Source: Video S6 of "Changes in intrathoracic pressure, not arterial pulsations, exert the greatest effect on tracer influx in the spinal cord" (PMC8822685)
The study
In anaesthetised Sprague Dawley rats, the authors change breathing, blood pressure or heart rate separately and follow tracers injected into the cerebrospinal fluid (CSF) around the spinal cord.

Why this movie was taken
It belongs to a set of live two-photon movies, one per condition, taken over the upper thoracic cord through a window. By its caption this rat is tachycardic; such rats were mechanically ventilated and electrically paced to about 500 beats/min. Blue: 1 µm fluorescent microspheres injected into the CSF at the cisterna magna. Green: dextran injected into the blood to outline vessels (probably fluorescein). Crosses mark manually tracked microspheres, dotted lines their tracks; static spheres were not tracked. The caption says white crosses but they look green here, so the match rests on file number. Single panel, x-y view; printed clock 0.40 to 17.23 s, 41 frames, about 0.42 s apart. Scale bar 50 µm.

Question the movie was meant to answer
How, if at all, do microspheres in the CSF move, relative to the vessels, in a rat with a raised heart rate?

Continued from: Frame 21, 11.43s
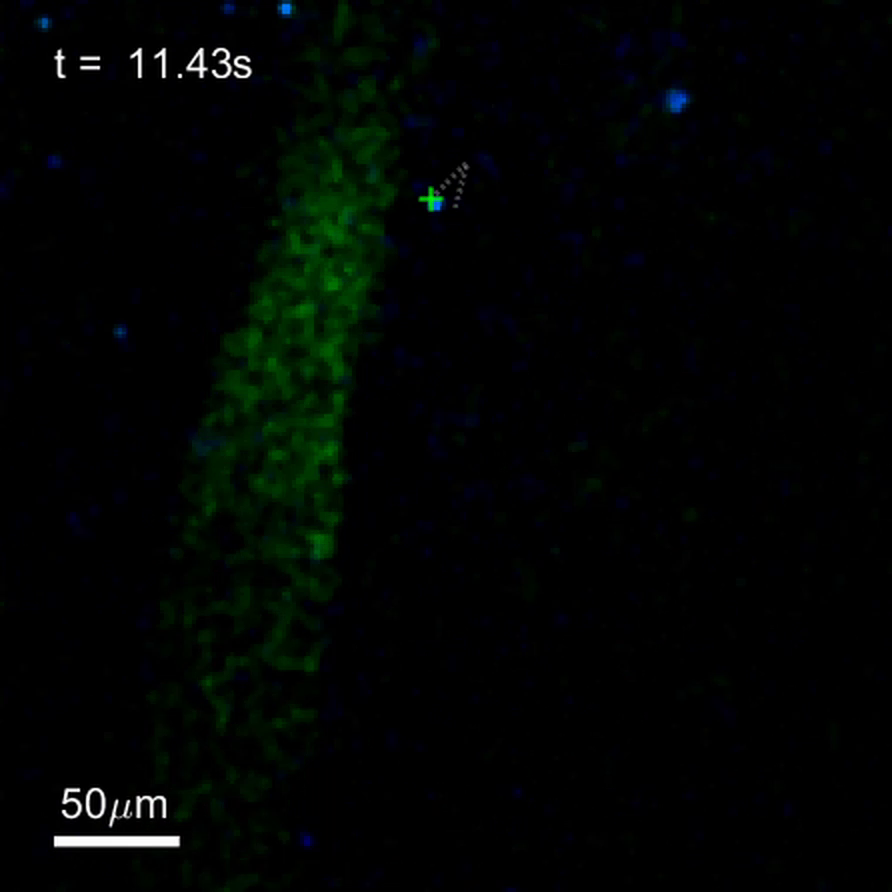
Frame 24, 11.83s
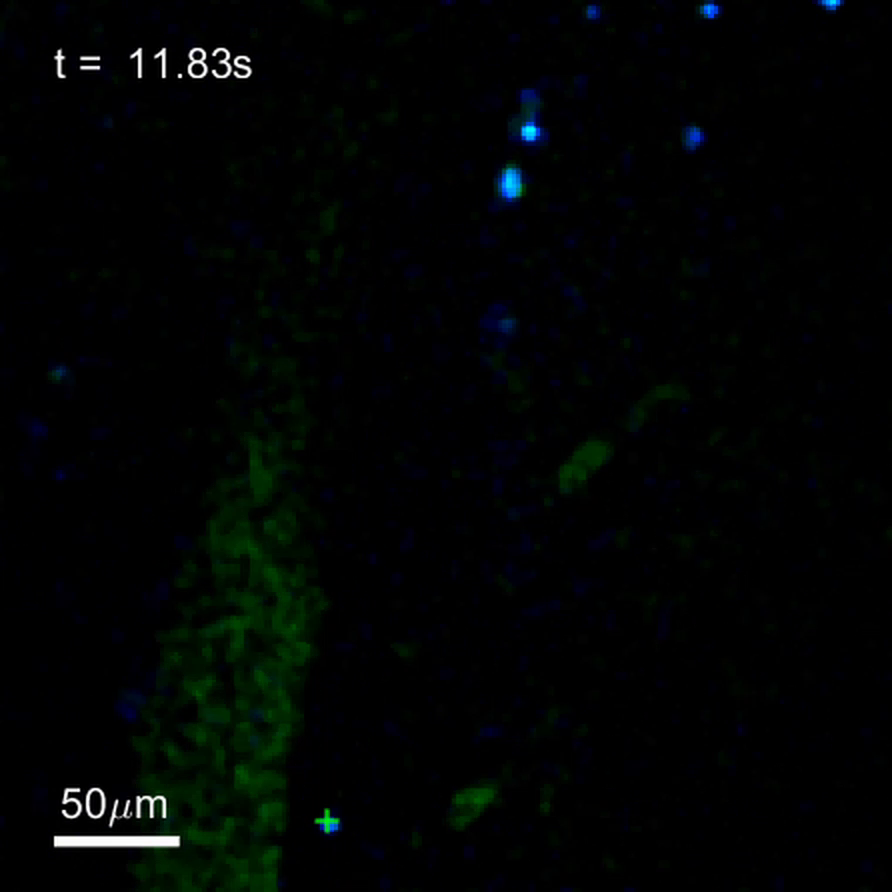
The CSF beside the large vessel completes about one heartbeat of back-and-forth motion here. The microsphere goes about 12 µm toward the vessel's lower end and outward by 11.48 s, then about 25 µm toward its upper end and inward by 11.51 s, at roughly 0.7 mm/s. At 11.48 s, about one paced beat after its track began, it lies within about 5 µm of its start. This supports pulse-driven oscillation with little net advance over that beat.

The next beat-apart pair also nearly matches along the vessel but differs by about 23 µm sideways, toward it. The loop therefore does not repeat exactly; slower flow, beat-to-beat variation or imperfect phase matching could explain this. The vessel edge shifts less than the sphere, so tissue motion alone is unlikely.

By 11.83 s the vessel has lost its upper half while small vessel segments and bright spheres enter focus, so the cord has changed depth again. A newly marked sphere about 16 µm from its edge has no path yet.

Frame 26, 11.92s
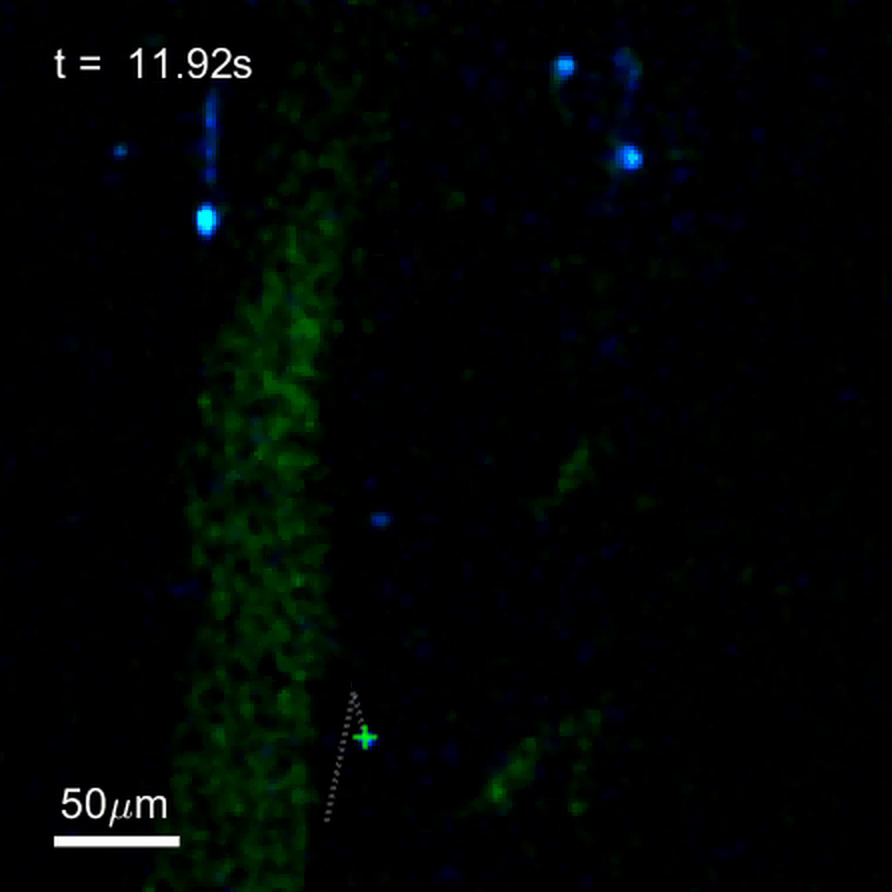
The CSF beside the large vessel surges and reverses again within a single heartbeat. The marked microsphere runs about 53 µm toward the vessel's upper end by 11.88 s, at roughly 1.1-1.3 mm/s, then returns about 19 µm by 11.92 s at less than half that speed. It stays 16-21 µm from the visible wall, and its outward run nearly matches the 50 µm one at about 6.87 s, so the pulse probably drives excursions of similar size seconds apart. About 37 µm remains unrecovered, but only about three quarters of a beat has been sampled, so this is not net transport.

The cord's depth reverses alongside the flow: the vessel's visible length shrinks by some 50 µm, then extends far beyond its starting length. A shared arterial pulse could move both, although the run at 2.27 s did not show this pairing. The vessel edge shifts only 6-8 µm sideways, enough to contribute to the sphere's outward drift but not to its long run, unless unseen sliding along the vessel adds to it.

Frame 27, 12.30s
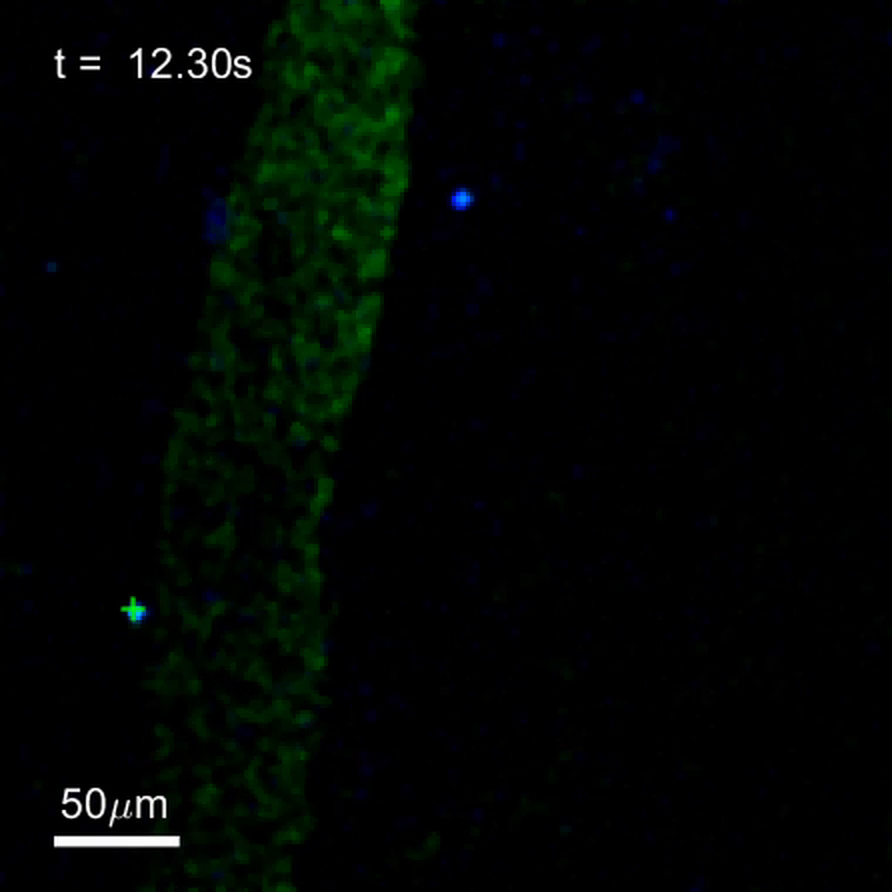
The cord has moved again relative to the focal plane, and the large vessel is now cut along the whole field, over 350 µm, while the small vessels have almost vanished. The printed 12.30 s probably means 12.03 s, because this clock misplaces the zero, so only about one beat separates this view from the last. A different plane at nearly the same cardiac phase favours a slower contribution, probably ventilation. The lumen looks about 65 µm wide against roughly 50 µm before; in the lower half it is mainly the edge facing away from the small vessels that lies further out. A section nearer the vessel's widest level explains this better than dilation, since the length in focus changed too.

A dim patch lies within about 5 µm of where a bright microsphere or clump was at 11.92 s, now at the vessel's visible edge. Spheres stuck to the wall or overlying pia and leaving focus would do this, but so would a free sphere returning after one beat, so the patch is not a safe fixed reference.

The authors start a mark about 9 µm from the wall, on the side opposite the recent tracks, but with no path and about one beat elapsed, this interval gives no CSF velocity.

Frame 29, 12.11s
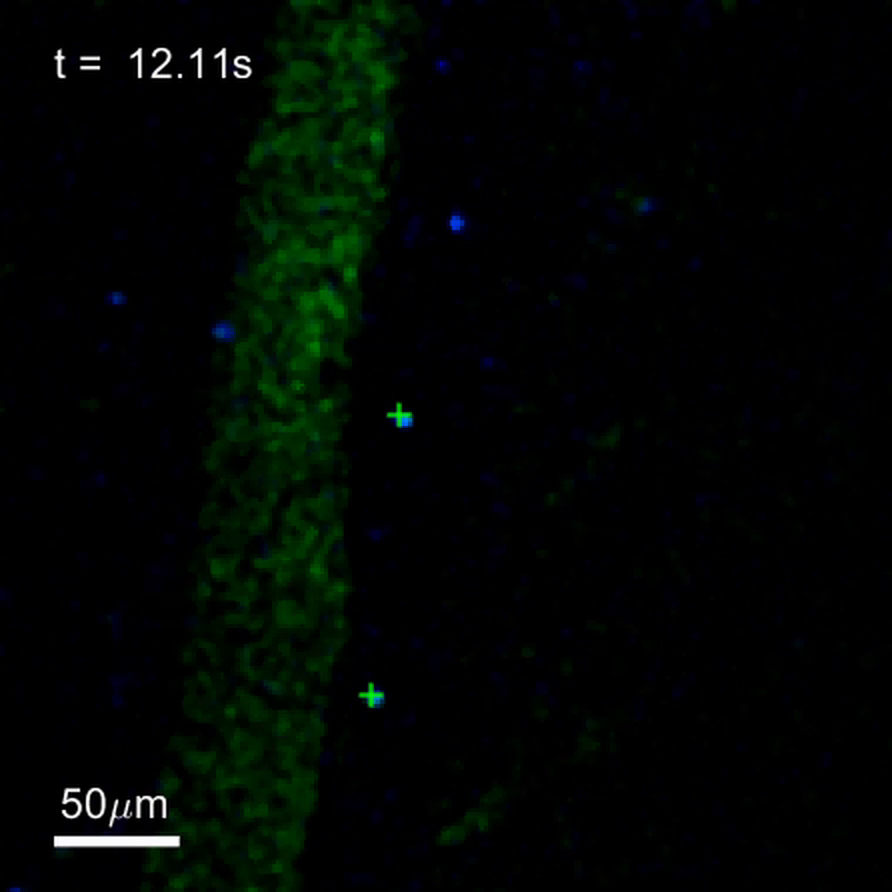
CSF on the far side of the large vessel surges toward the vessel's upper end within a third of a beat. The marked microsphere moves about 34 µm along the wall between the frames printed 12.30 and 12.80 s, which are probably 12.03 and 12.08 s, so its speed is roughly 0.85 mm/s, typical of pulse-driven runs rather than of slow drift. Over the same interval an unmarked sphere across the vessel shifts only about 12 µm, mostly sideways toward it, and a sphere 13 µm back from there by 12.11 s is probably the same one. The two sides therefore do not move alike at this moment; different depth, shear or a phase difference could explain that. Shared tissue sliding is unlikely to account for the longer run.

Read this way, the frames to 12.11 s follow one another directly and span less than one beat. At 12.11 s a wall-side sphere sits some 45 µm nearer the vessel's lower end than the dim patch did at 12.03 s, so either that patch was free or this is another sphere. Two newly marked spheres lie about 20 µm from the wall and 110 µm apart along it, well placed to test whether CSF moves in unison.

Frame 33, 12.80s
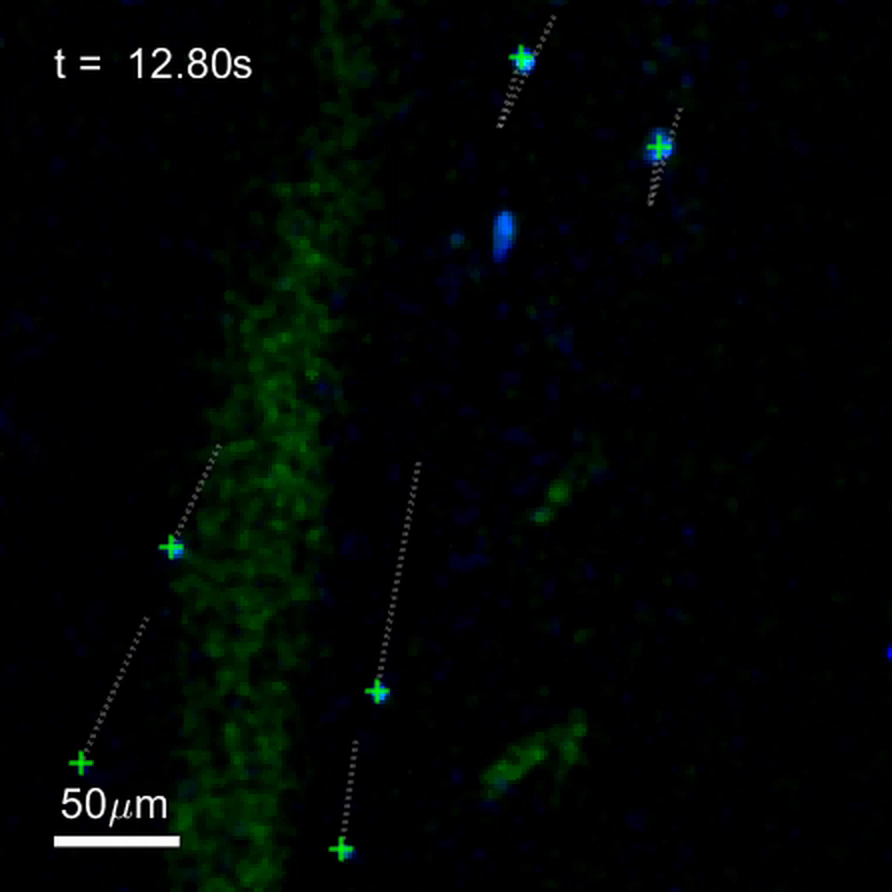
The CSF around the large vessel surges strongly, but not in unison. From 12.11 to 12.16 s the two marked microspheres both run toward the vessel's lower end, one about 28 µm and the other 54 µm. From 12.72 to 12.75 s two spheres well away from the vessel run 40-50 µm the same way, then retrace 25-30 µm by 12.80 s. Over that same return interval, four spheres nearer the vessel and toward its lower end run 43-93 µm the opposite way, up to about 2 mm/s if correctly matched.

Spheres on both sides of the vessel share that last run, so the fast flow does not circulate oppositely along its two walls here. The split between upper and lower spheres could reflect a travelling phase difference, shear or swirling. Line-by-line scanning could also create some of it, since lower spheres are probably sampled later in the beat.

The cord keeps changing depth, and two small vessel segments shift in different directions, so shared tissue sliding cannot explain the runs.

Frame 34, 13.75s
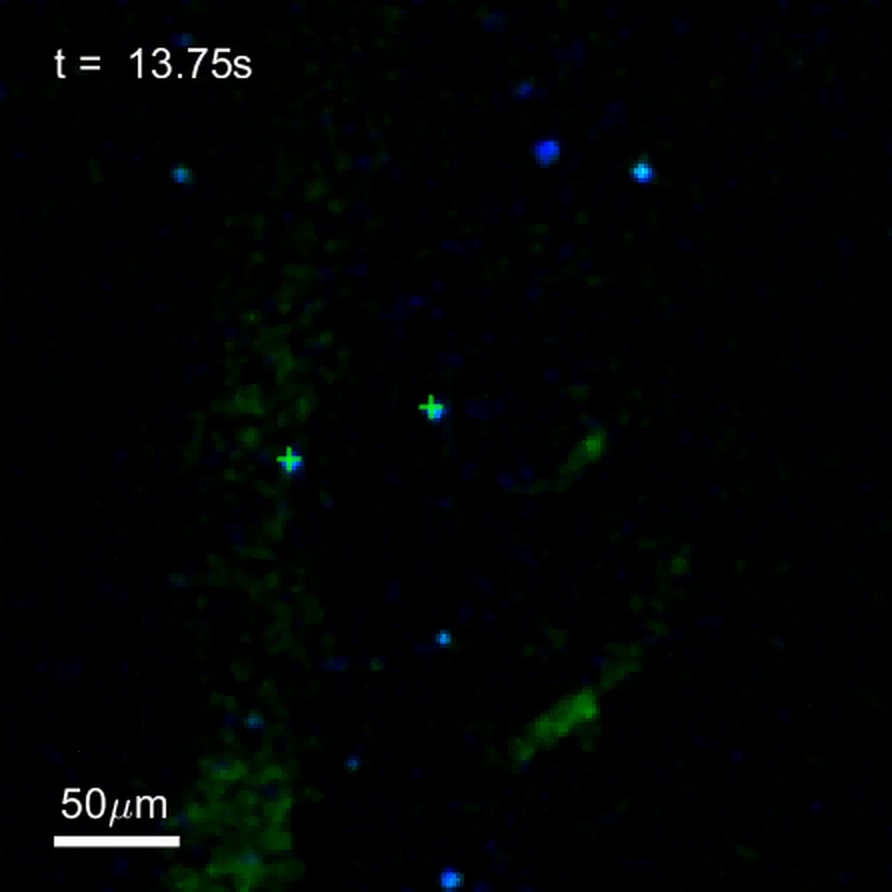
The cord and its vessels have moved through the focal plane again, opening a view of CSF directly above or below the large vessel. Blood dextran now fills only this vessel's lowest 50 µm or so and is faint along the rest. One small vessel, meanwhile, becomes longer and brighter, so loss of dye is unlikely. The visible small-vessel pieces lie about 15-25 µm further toward the large vessel's upper end, probably because tilted vessels are cut at a new depth.

One of two newly marked microspheres lies within the large vessel's former outline, while the other is about 43 µm outside it. The vessel's lower end has barely shifted sideways, so the first sphere probably occupies fluid over or under the wall, not a space left by sideways displacement. About eight beats have passed and neither sphere has a path, so this interval gives no CSF velocity or net flow.

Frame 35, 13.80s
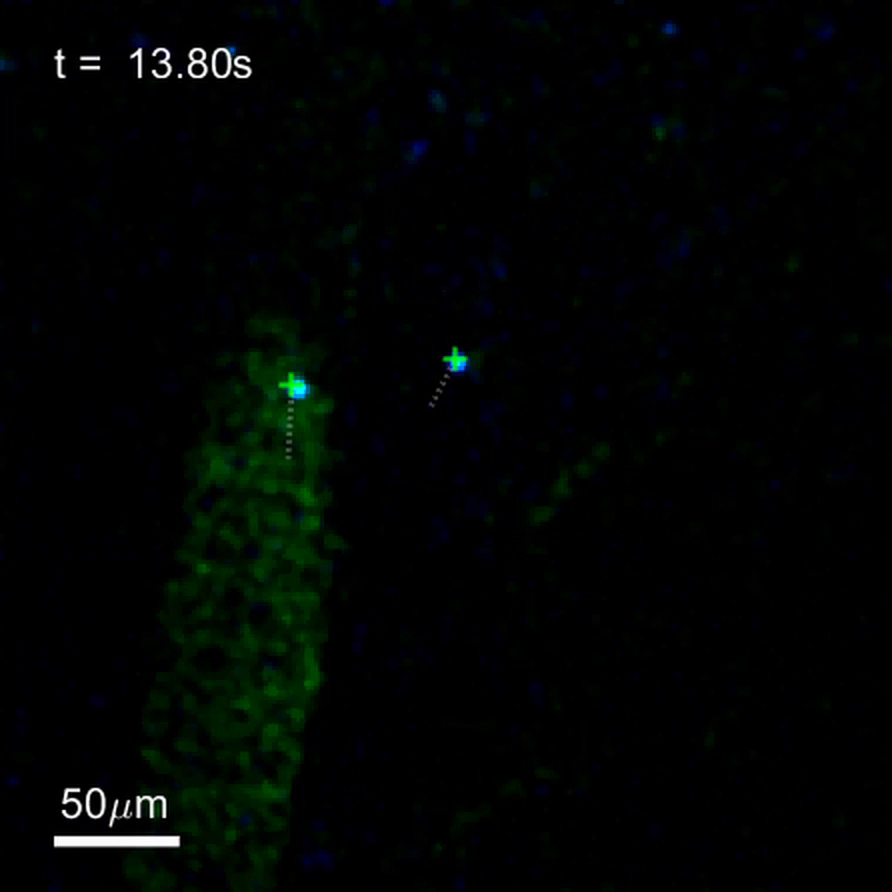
The CSF over or under the large vessel surges toward that vessel's upper end, and fluid beside it moves broadly the same way. In about a third of a beat, the microsphere overlying the vessel travels some 30 µm almost straight along its axis, at roughly 0.7 mm/s. The one beside it goes about 21 µm, at 0.5 mm/s, veering away from the vessel. The fluid therefore shares a direction but not a speed, which could reflect shear, a difference in depth or scan timing.

The large vessel returns to focus over about 230 µm, confirming that it had not lost its dye, while the small vessels nearly vanish. The first sphere now lies about 11 µm inside the lumen's visible edge, near where the vessel fades. It is probably in CSF just over or under the wall, as the last note suggested, since the spheres were injected into CSF. The upper small vessel's visible piece shifts the opposite way, probably from changing depth, so shared in-plane tissue motion does not readily explain the runs.

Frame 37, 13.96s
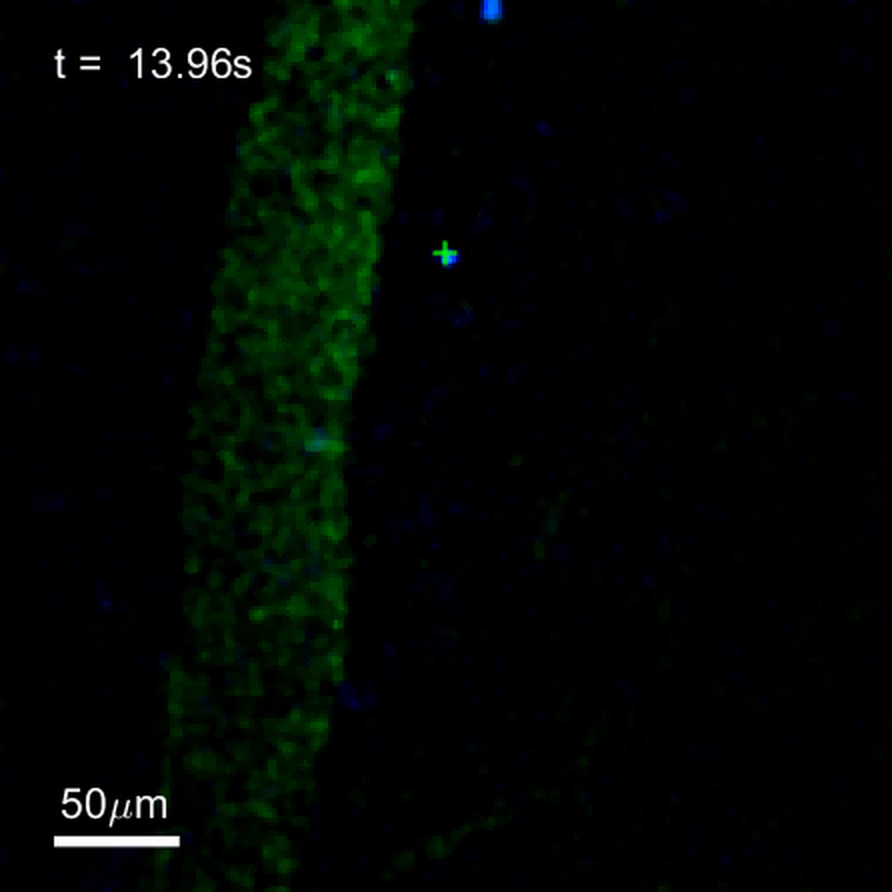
The CSF reverses again within one beat, and more strongly away from the large vessel than over it. By 13.83 s the outer microsphere swings about 39 µm toward the vessel's lower end, at roughly 1.1 mm/s, passing its starting level by some 20 µm. The sphere overlying the vessel falls back only about 6 µm and slips some 11 µm sideways to the wall's visible edge. That edge moves a few micrometres the same way, so tissue motion may contribute to the slip. Drag near the wall, a difference in depth or a phase lag could explain the unequal reversals. Neither path covers a full beat, so neither gives net transport.

By 13.96 s, about one beat later, the large vessel fills the field's length and the loose group of spheres seen at 13.83 s has gone. Such different planes at nearly matching cardiac phase again hint at a slower contribution, perhaps ventilation. A dim spot inside the wall, about 16 µm from the first sphere's last position, might be that sphere out of focus. A new mark, about 27 µm from the wall, has no path yet.

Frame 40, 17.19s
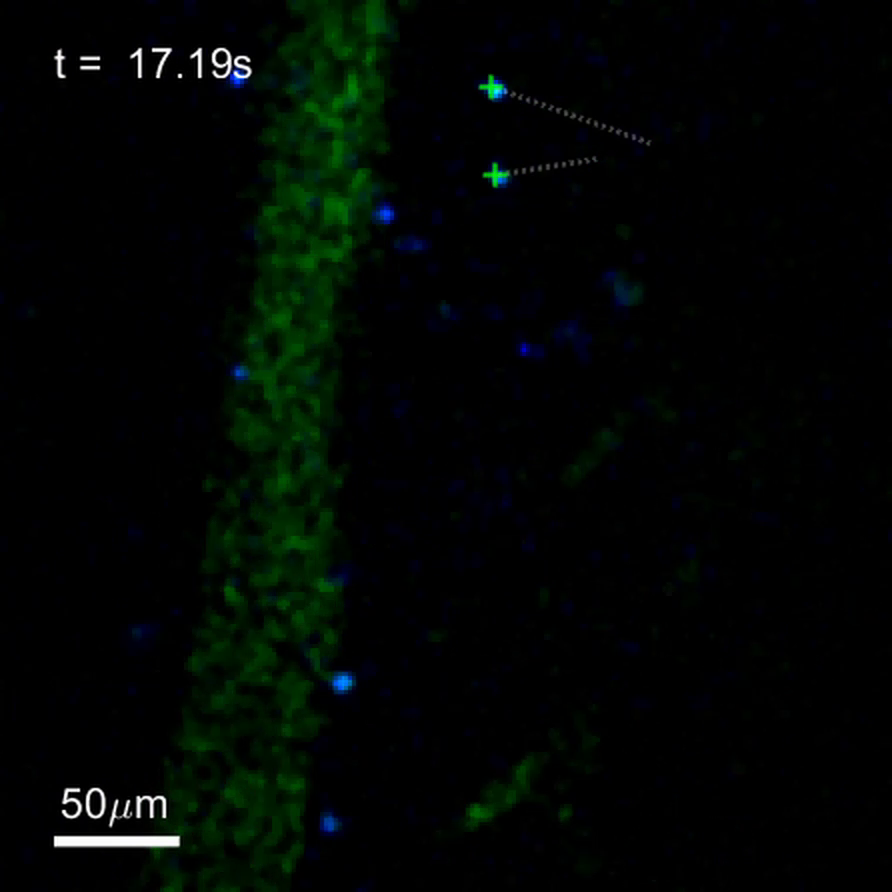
The CSF now surges toward the large vessel rather than mainly along it. From 17.16 to 17.19 s the two marked microspheres run about 66 and 40 µm, roughly 2 and 1.2 mm/s, stopping some 45 µm from the wall. One also veers toward the vessel's upper end and the other slightly toward its lower end, so their separation grows from about 22 to 35 µm. The facing wall hardly moves, so tissue displacement does not explain this; swirling, or flow bent by nearby tissue, might. Identity is less secure here, because an unmarked sphere at 17.16 s lay within about 5 µm of one track's end.

Earlier, from 13.96 to 14.00 s, a sphere 25 µm from the wall moved only 12 µm toward the upper end, about 0.3 mm/s, nearly parallel to the vessel. These bursts are 3.2 s apart, so they give no net flow.

The large vessel narrows by about 10 µm as its far edge moves in and small vessels return, again probably a depth change rather than constriction.

